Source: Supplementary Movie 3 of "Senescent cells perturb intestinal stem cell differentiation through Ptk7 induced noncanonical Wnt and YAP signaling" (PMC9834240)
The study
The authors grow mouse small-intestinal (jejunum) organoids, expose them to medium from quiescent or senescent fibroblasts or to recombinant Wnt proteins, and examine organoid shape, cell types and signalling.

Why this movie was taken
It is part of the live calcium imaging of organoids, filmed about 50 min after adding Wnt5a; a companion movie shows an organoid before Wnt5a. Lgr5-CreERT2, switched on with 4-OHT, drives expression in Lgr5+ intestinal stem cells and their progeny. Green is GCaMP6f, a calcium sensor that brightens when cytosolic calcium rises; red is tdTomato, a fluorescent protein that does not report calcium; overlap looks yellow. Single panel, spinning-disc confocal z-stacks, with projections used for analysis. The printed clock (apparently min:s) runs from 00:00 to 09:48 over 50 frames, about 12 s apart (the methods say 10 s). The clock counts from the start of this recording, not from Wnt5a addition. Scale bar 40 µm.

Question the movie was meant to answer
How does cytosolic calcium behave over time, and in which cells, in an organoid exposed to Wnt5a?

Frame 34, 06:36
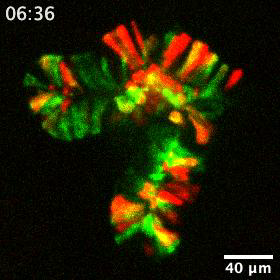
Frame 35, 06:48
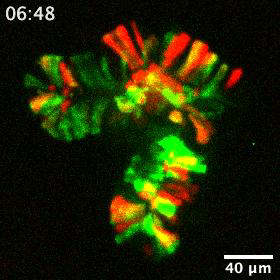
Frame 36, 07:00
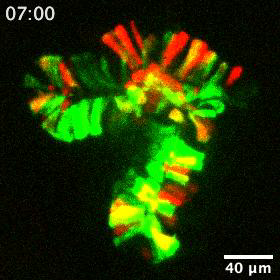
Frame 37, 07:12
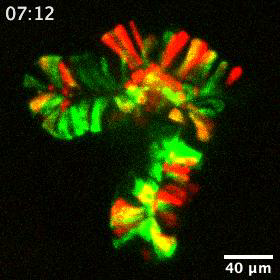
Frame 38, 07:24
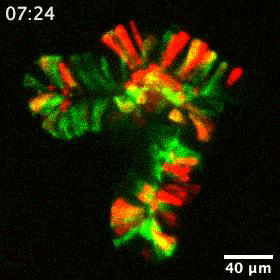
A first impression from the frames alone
One calcium pulse crosses lobes within about 24 s, after minutes of isolated single-cell flashes. Seen: GCaMP6f rises in a small patch at 06:36, across several lower-lobe cells at 06:48, and in all three regions at 07:00. Most cells are near rest by 07:24. For more than six minutes before this, flashes stayed within single cells. Inference: the tissue can switch from non-spreading local release to regenerative multicellular signalling about an hour into Wnt5a exposure. The notes report no lobe-crossing pulse in the recording before Wnt5a. Raised IP3, stronger coupling or nucleotide release could each explain the switch. One organoid without a vehicle control cannot assign it to Wnt5a.

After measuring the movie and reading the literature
One calcium pulse sweeps an intestinal organoid
In one gut organoid filmed about 57 minutes after Wnt5a, a single calcium pulse starting in a small patch spread through more than half of the labelled area within 24 seconds and was followed by a small tissue movement, and about a minute later a second group of cells, nearly all missed by the pulse, lit up; whether Wnt5a caused this was not tested.

First, what cannot be tested: with one organoid, no vehicle recording and no blockers, neither Wnt5a dependence nor the messenger can be assigned.

The pulse itself is real: one event in one organoid. GCaMP signal rose in a few neighbouring patches of the lower lobe at 06:36, joined into one area at 06:48, and at 07:00 reached the left lobe's lower wall and the right/upper side: 608, 2638, 11083 active pixels, in total 59% of the labelled area. Response fell with distance, from about 95% of regions near the origin to 6% beyond 120 um. Regional signal was back at baseline by 07:24. Red stayed flat and background barely rose, so lamp, focus and glare do not explain it. A focal start with spread is best read as an intercellular calcium wave, at least about 3-5 um/s.

Two features were missed. A second multicellular event lit the upper-left wall at 08:12, with 7% of it inside pulse territory against about 52-55% for random placement. This suggests recruited cells were briefly refractory, but it is one pair, and small flashes reappeared in pulse territory by about 108 s. The tissue also moved: a 0.84 um step at 07:00 against a maximum of 0.07 um in quiet frames and the whole baseline movie, and a smaller 0.15 um step with the second event. Calcium began before the large step, but in the distant lobes both fall within one 12-s frame; cause is untested.

The same organoid before Wnt5a shows no such pulse, only a three-patch flash. Fig. 5d plots few-cell synchronous spikes at 23 and 82 min after Wnt5a. This leans toward Wnt5a, but rare spontaneous waves would often miss a 10-min baseline. Outside the events mean activity was similar, while strong local signals were 1.5-2.5 times commoner after Wnt5a, so the effect may not be purely collective; unknown display scaling prevents a firm comparison. 'A switch to regenerative signalling' overstates two events, after which local flashes continued.

The paper uses this moment as its 50-min image and plots the synchronous spike; its text reports only increased levels and oscillations, and its AUC and peak plots pool everything. Intercellular calcium waves are known in intestinal enteroids through ADP-P2Y1 and organoid monolayers, and spikes with waves and proposed refractory periods in fly discs. So this is a new case of a known kind. The second territory and the movement were not found in print, and rest on one organoid.

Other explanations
1. Synchronous external trigger (medium or stage disturbance, light). Against: focal origin, 24-s spread, and red displacement near baseline (0.067 um) when calcium is already rising at f34. ~7%.
2. Mechanical event first, stretch-evoked calcium. The large step is at f36, after calcium began at f34, but the distant lobes lit in that same frame, so for them the order is unresolved. Deformation of unlabelled tissue cannot be excluded. ~15% as initiator.
3. Cell death, extrusion or damage at the origin. No debris or lasting bright cell seen in f32-36, at low resolution. ~15% as initiator.
4. Artefact, glare, projection. <2% for the pulse; glare may inflate weak central ROIs.
5. Non-overlap of event 2 is not refractoriness but chance or two coupled domains. ~50%. The placement test rejects random placement, but it is one pair, seen before it was tested. Flashes reappeared inside pulse territory at f45 and f49 (2 of 2 flashes in f44-50; none outside), so any refractory state had ended for those places by ~108 s; the 72-s gap itself is untestable.
6. Spontaneous rare waves independent of Wnt5a. ~50%.

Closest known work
Nearest opened: PMC7891116 (commentary on Chang-Graham 2020 Science): intercellular calcium waves carried by ADP-P2Y1, replicated in human jejunal enteroids, with basal ADP-P2Y1 calcium signalling. Same: multicellular waves in intestinal organoid epithelium. Differs: rotavirus, human. Primary paper PMC7957961 could not be opened.
PMC9834240 (source, opened): plots the synchronous spike, does not call it a wave.
PMC11740935 (opened): waves counted in cell and human jejunal organoid monolayers, mock controls included; rotavirus NSP4.
PMC6658527 (opened): calcium spikes in human enteroids, rotavirus.
PMC5317010 (opened): spikes and gap-junction/IP3R waves in fly discs, proposed refractory period and actomyosin link.
PMC12153901 (opened, passages): review of mechanics and calcium waves.
PMC8601605, PMC2098868 (abstracts in search only): spikes-to-waves in fly discs; tiling by refractory periods in retina.
Left as new: this instance in a Wnt5a-exposed mouse organoid, the near-exclusive second territory, and the time-locked movement; no search hit described these.

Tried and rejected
Artefact: red mean flat, background rise small, drift sub-pixel before f35. SLIC segmentation failed; 7x7-px ROIs used instead. 'Strictly single-cell before the pulse': rejected.

WITHDRAWN: my earlier claim that single-cell activity is unchanged outside the pulse, so that the Wnt5a effect is only the collective events. Mean dF/F0 is similar, but strong ROI-frames are 1.5-2.5 times commoner after Wnt5a (0.29-1.14% against 0.18-0.46%), in f1-33 alone about 2.5-2.7 times. Display scaling between the movies is unknown, so this cannot be attributed either way.

NARROWED: refractoriness, because 2 small flashes reappeared in pulse territory by f45-49.

Caveats: 8-bit compressed display pixels; ROIs are not cells; no cell count was made.

